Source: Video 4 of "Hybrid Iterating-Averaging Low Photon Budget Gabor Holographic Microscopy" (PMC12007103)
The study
The authors develop computer methods for label-free quantitative phase imaging by in-line holography at very low light, and compare three reconstruction algorithms: Gerchberg-Saxton (GS), Gabor averaging (GA) and iterative Gabor averaging (IGA).

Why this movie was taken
It is one of six time-lapses of live, moving human spermatozoa, covering two camera exposures (4 ms and 0.3 ms, same laser power) and the three algorithms. This one is the 0.3 ms, low photon budget recording reconstructed with GS. No stain or fluorescent marker is used; grey level shows reconstructed phase (optical delay through the sample), not absorption. Each frame is computed from three holograms (450, 532 and 635 nm) taken in one colour-camera snapshot on a microscope with a 20X objective. Single panel; 300 frames at 90 fps, printed clock 0.00 to 3.32 s. Scale bar 20 µm.

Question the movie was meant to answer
What can be seen of the sperm cells, their tails, their movement and the background when low-light data are reconstructed with GS?

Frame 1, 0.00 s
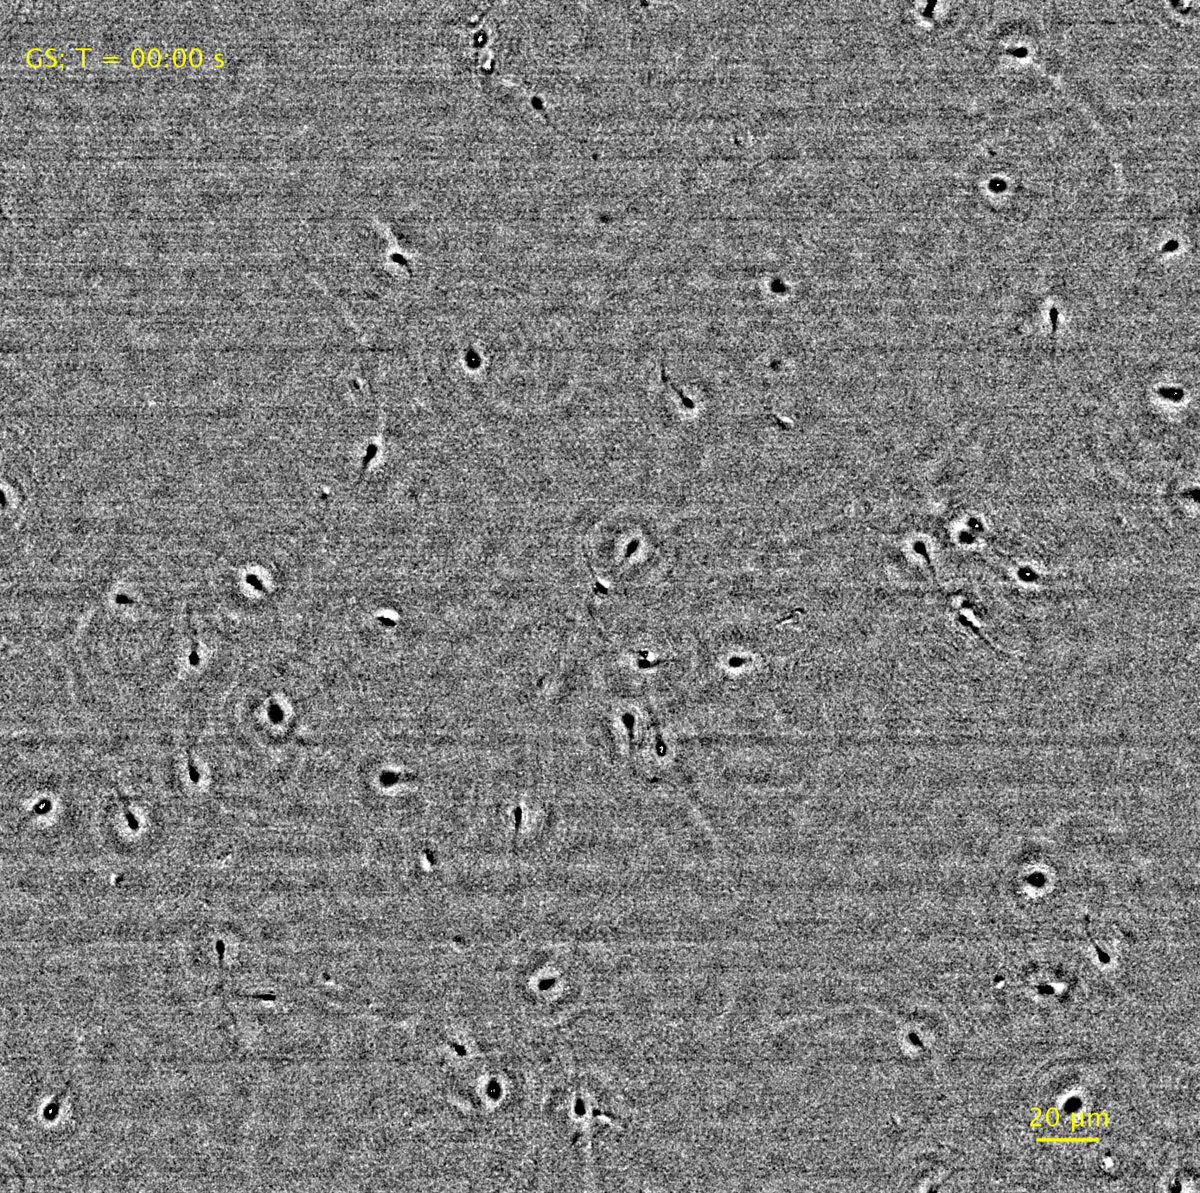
These are live human spermatozoa, each a compact head about 5 µm long carrying condensed DNA, a midpiece packed with mitochondria, and a flagellum about 50 µm long. From other work, dynein motors sliding the microtubule doublets of the axoneme bend the flagellum in waves, typically at around 10-20 Hz, pushing the cell forward and often rolling its head. At 90 fps each beat should be sampled several times, and a 0.3 ms exposure should nearly freeze it; the test is how much of this anatomy and motion survives with so few photons.

Several dozen cells lie scattered with heads pointing in many directions, so the population shows no obvious shared heading. The dense heads delay light most and stand out clearly, many with a short tapering stub that is probably the midpiece and proximal tail. The thin distal flagellum delays light far less and mostly sinks into the grainy, banded background. A few long, faint curves near heads, tens of micrometres long, have the opposite contrast to the heads and tail stubs, so they cannot safely be called flagella. Differences in head outline probably combine flat or edge-on orientation with depth, since the rings around many heads are residual diffraction, not cell structure. Smaller specks may be debris or out-of-focus cells. One frame cannot tell swimmers from immotile sperm.

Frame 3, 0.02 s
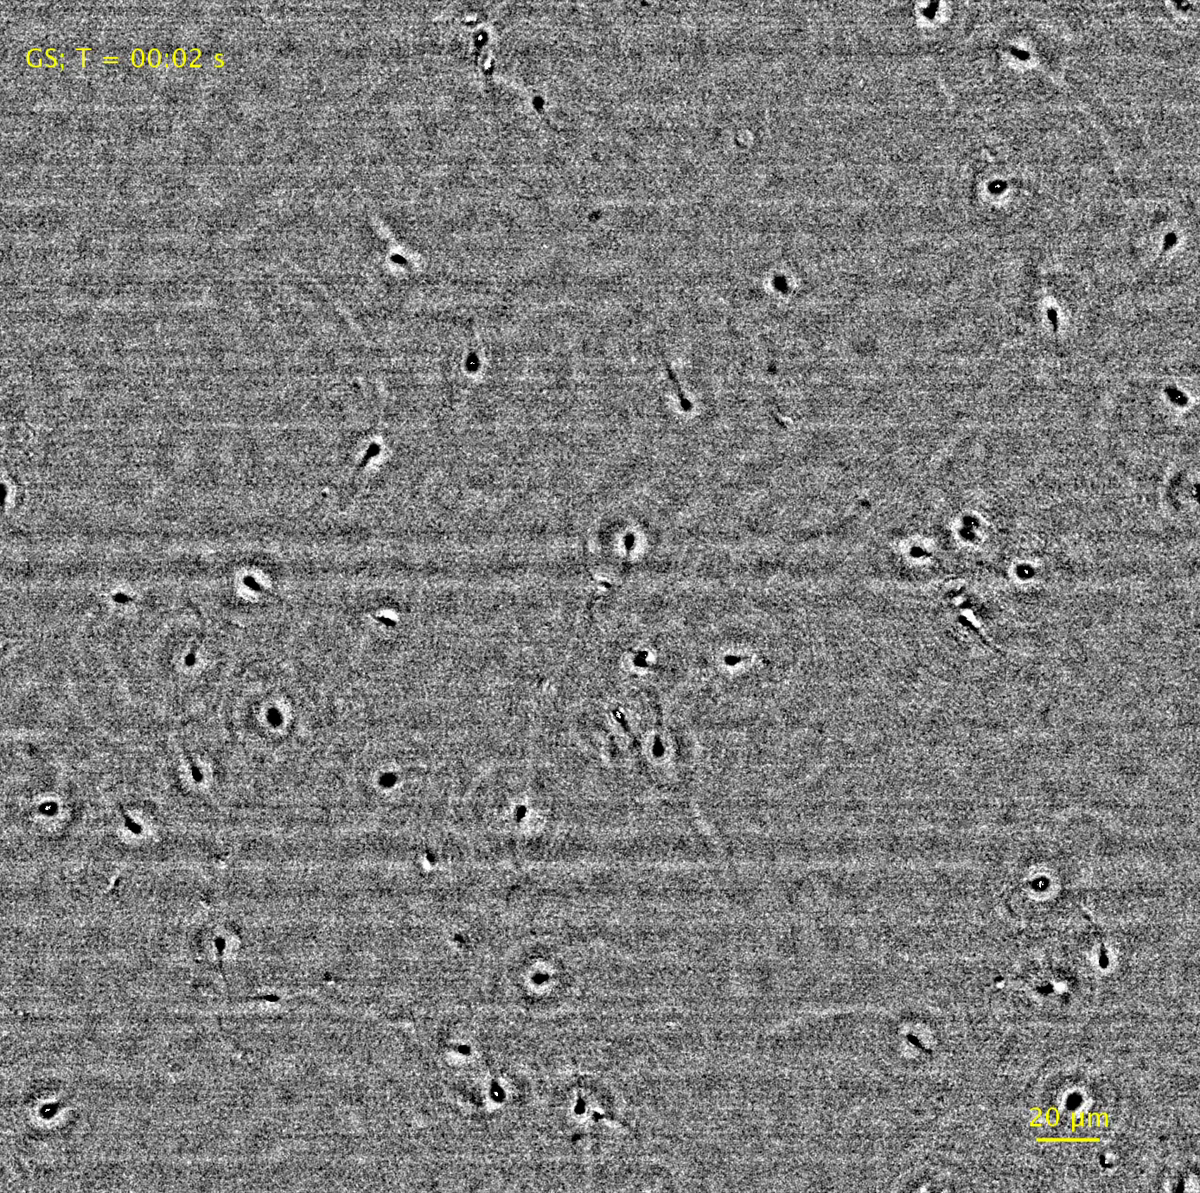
Many of these sperm are alive and beating: within about 22 ms their heads swing by tens of degrees while moving only 1-3 µm. In the cluster right of centre, one cell turns its head from steep to nearly horizontal. Another near the middle of the field rotates toward upright and shifts about 2 µm. This is what a flagellar wave should do, since bending the tail one way makes the head yaw the other way. The interval is well under one beat, so these shifts mix yaw with progress and do not give swimming speed.

In several cells the proximal tail stub shortens or disappears as the head outline changes, probably because the cell rolls or the tail bends out of focus. At lower left, one cell briefly shows about 30 µm of its tail, a thin line with the same contrast as its head that runs back past a neighbour. Other heads barely move and may be immotile, stuck or between strokes. Most distal tails are too near the noise, whose banding changes each frame, to follow a travelling wave.

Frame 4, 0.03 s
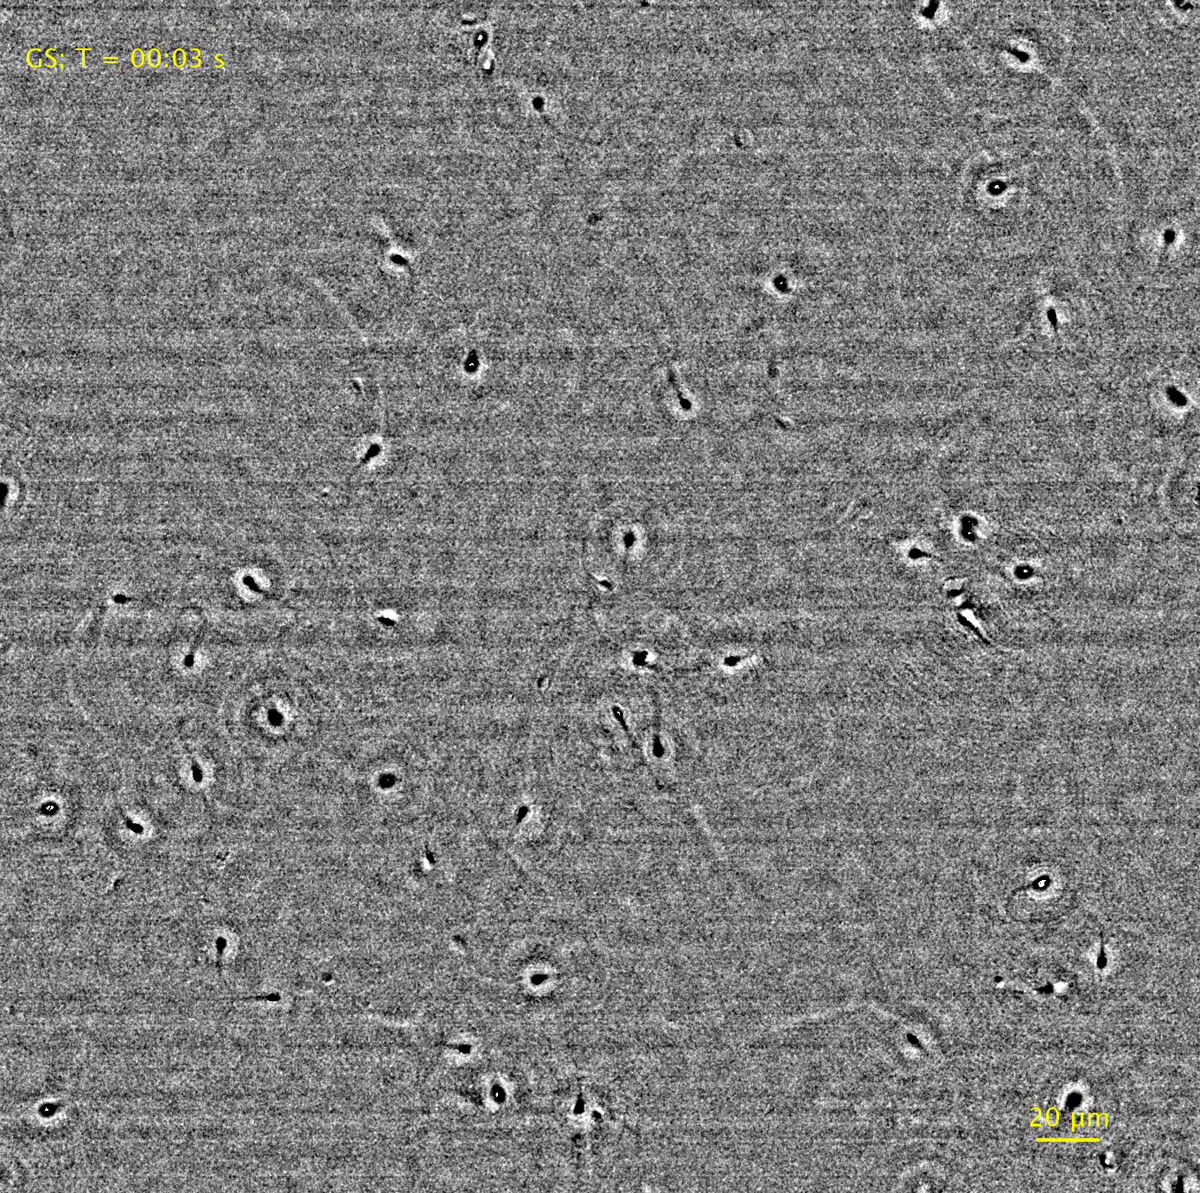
The beating sperm advance by a small fraction of a beat in these 11 ms, so their heads and necks re-angle while most cells move about 1 µm or less. A cell low in the centre tilts its head, and its proximal tail now points obliquely back. At lower right, one cell's tail stub swings toward upright, and a neighbour shows a stub where only a rounded head was visible, probably because it rolled or its neck came into focus.

That neighbour gives the most convincing flagellum here: the tail leaves the head with the same contrast as the head and neck and curls back underneath it, traceable faintly for about 30 µm, as a strongly bent axoneme would. A longer line beside another lower-right head is less convincing. It starts on the side of the head opposite the neck stub and has the reverse contrast, paler than the background, so it is probably background residue and not that cell's tail. Many heads barely change, so those cells may be immotile or between strokes.

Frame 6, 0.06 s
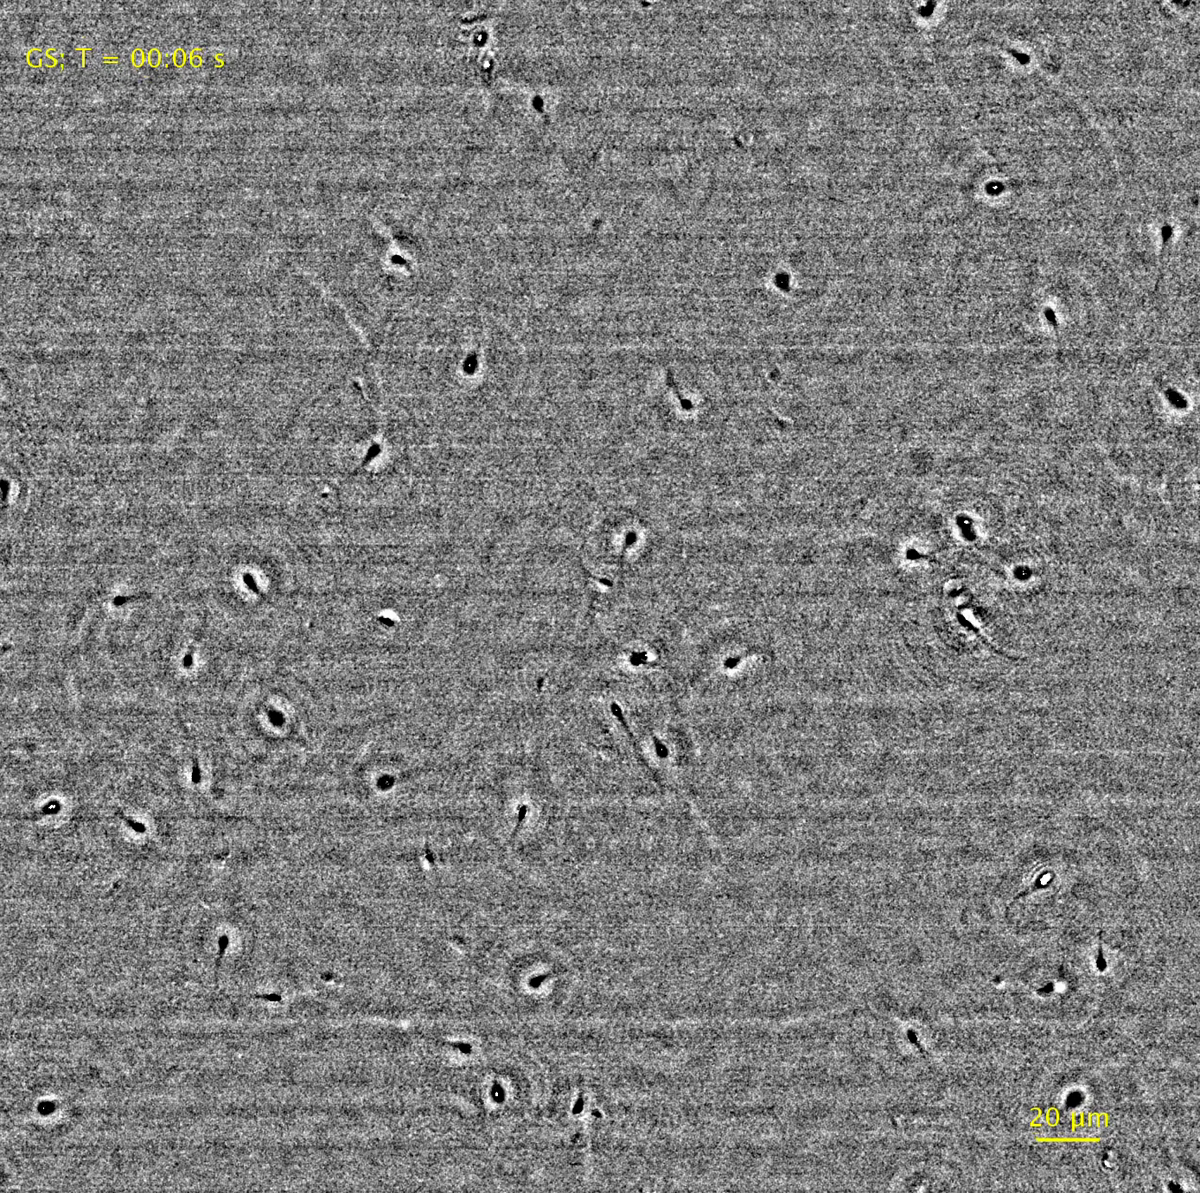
Motile sperm keep yawing as their flagella bend, with head centres shifting about 1-2 µm or less over these 22 ms. In the lower-left group, one cell straightens from tilted to upright, and a cell below the centre swings upright as its proximal tail lengthens toward its rear. Near the right edge, another shows roughly 20 µm of faint tail where only a stub was clear, probably because more of it now lies in focus or in the plane.

Beside the centre, a slim-headed cell's tail runs back past its neighbour for about 30 µm with the same contrast as its head. A paler line continues in the same direction beyond it, but its reversed contrast makes it doubtful as part of the same flagellum. Meanwhile that neighbour's head tips several tens of degrees.

The long pale curve near a cell at upper left does not change at all, and neither does the pale line by the lower-right cell, although that cell's head steepens as in a beat. A beating flagellum should have moved with the neck, so these lines probably do not belong to the cells. I cannot confirm a travelling wave.

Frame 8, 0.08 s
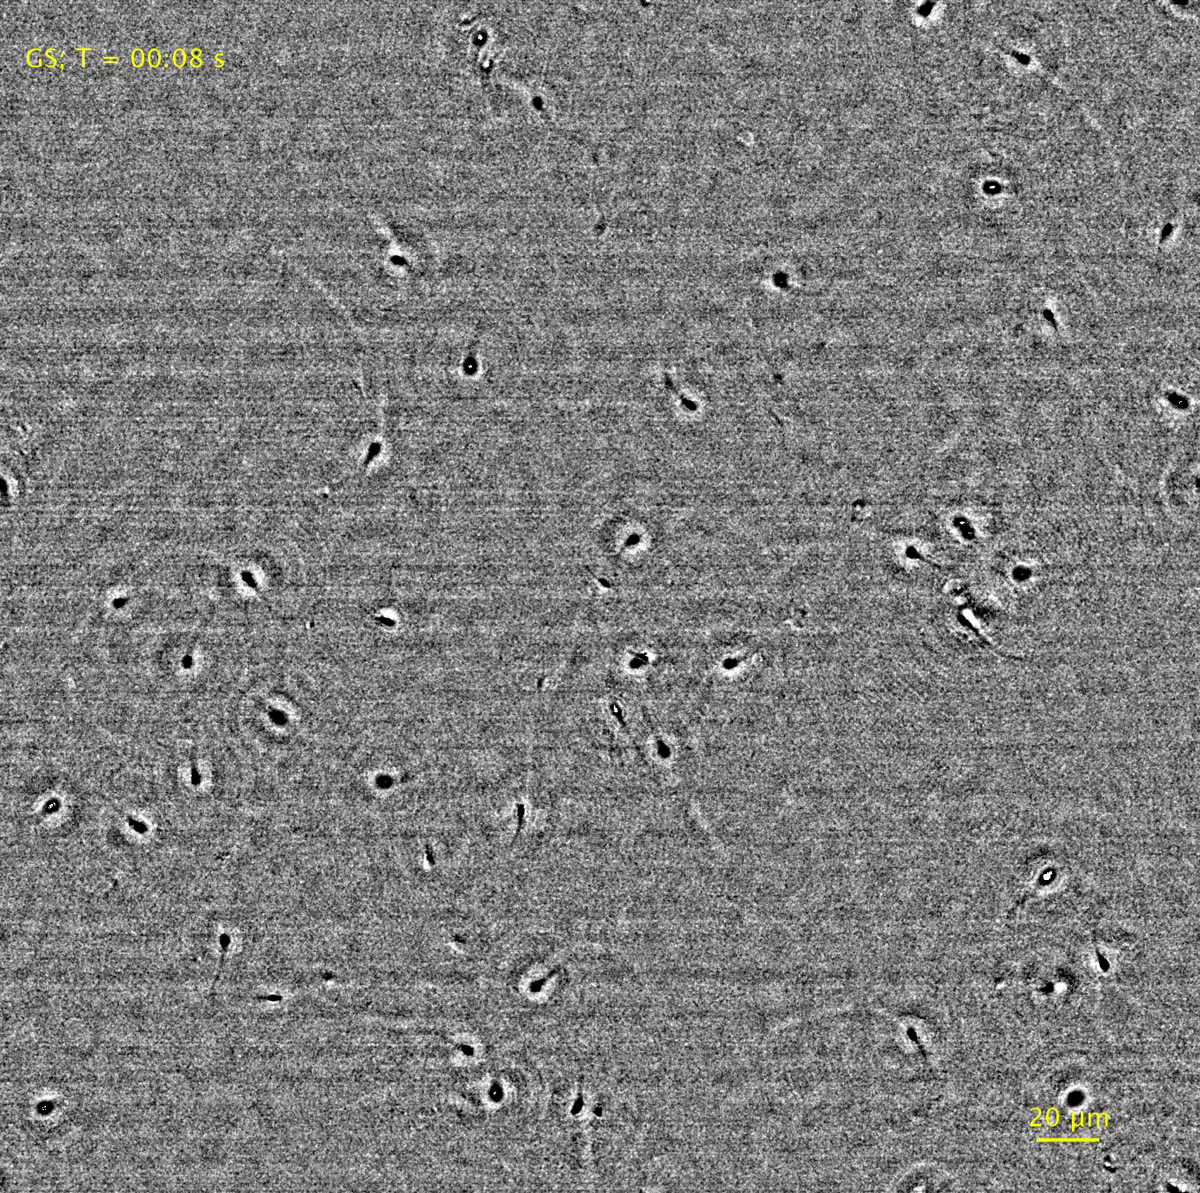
The motile sperm go on through part of a beat: heads re-angle by tens of degrees over these 22 ms while mostly staying within about 1-2 µm. In the bottom half near the midline, one cell's neck and proximal tail come clearly into view behind its head, with the same contrast as the head. The pale arc that seems to carry this tail on for another 20 µm has reversed contrast, so it may not be flagellum. Near the right edge, the cell that had shown about 20 µm of tail tilts its head and loses the tail from view, probably by rolling or bending it out of focus. At lower right, the cell whose tail curled underneath it still shows its proximal part, now straighter and pointing obliquely back, as a bend moving along or out of the focal plane would leave it.

The long pale lines stay put. The one at lower right forms an arch of about 40 µm on the side of the head away from its neck. The one at upper left, traced to the nearby head, spans about 70 µm, too long for one human flagellum, and that head tapers the opposite way. Neither behaves like a tail.

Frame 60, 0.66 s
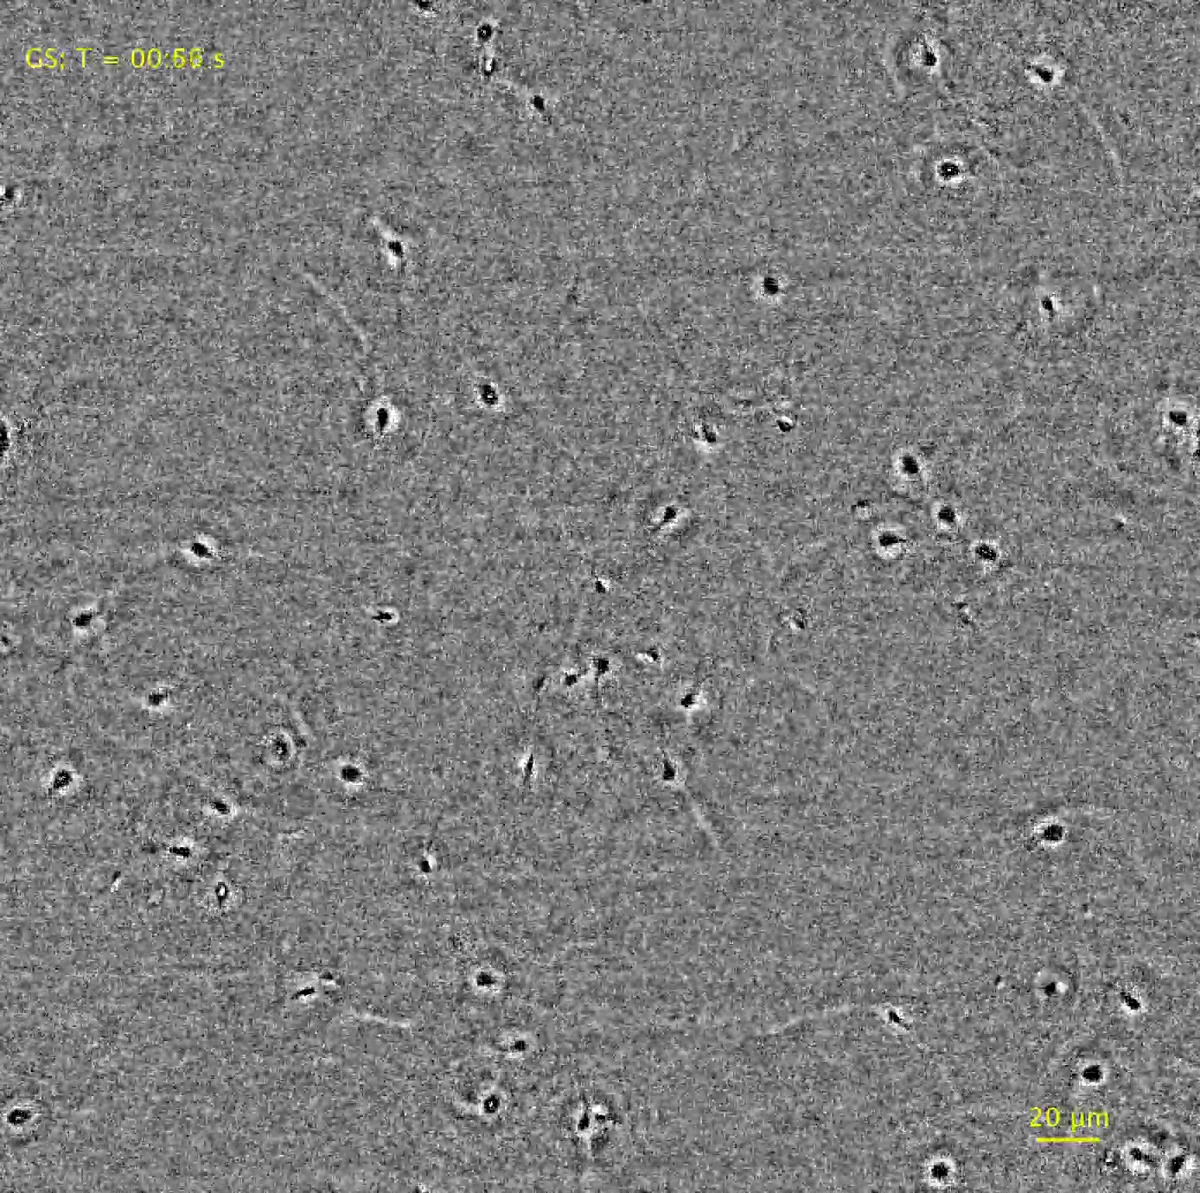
Much of this population is progressively motile: over 0.58 s by the clock, motile heads mostly travelled about 4-17 µm, and a few more than 20 µm, far more than the earlier yaw. The median is about 20 µm/s, with most cells between 7 and 30 µm/s. These may be slight overestimates, because many cells hop together around 0.3 s, as if a few camera frames were missing. At lower left, a cell moved up by about 15 µm, away from the side where its tail trailed. Below the centre, another advanced about 17 µm leftward with its tail behind, as expected when waves travel from neck to tip and push the head forward. Headings differ, so a common drift of the fluid cannot explain this. A few heads near the top and left of centre stayed within 1-2 µm and are probably stuck or immotile.

Several long, pale filaments kept their place while nearby heads moved toward them, including those at upper left, below the centre and at lower right. They therefore are not tails of those cells. They may be stuck or detached tails, strands or background residue.

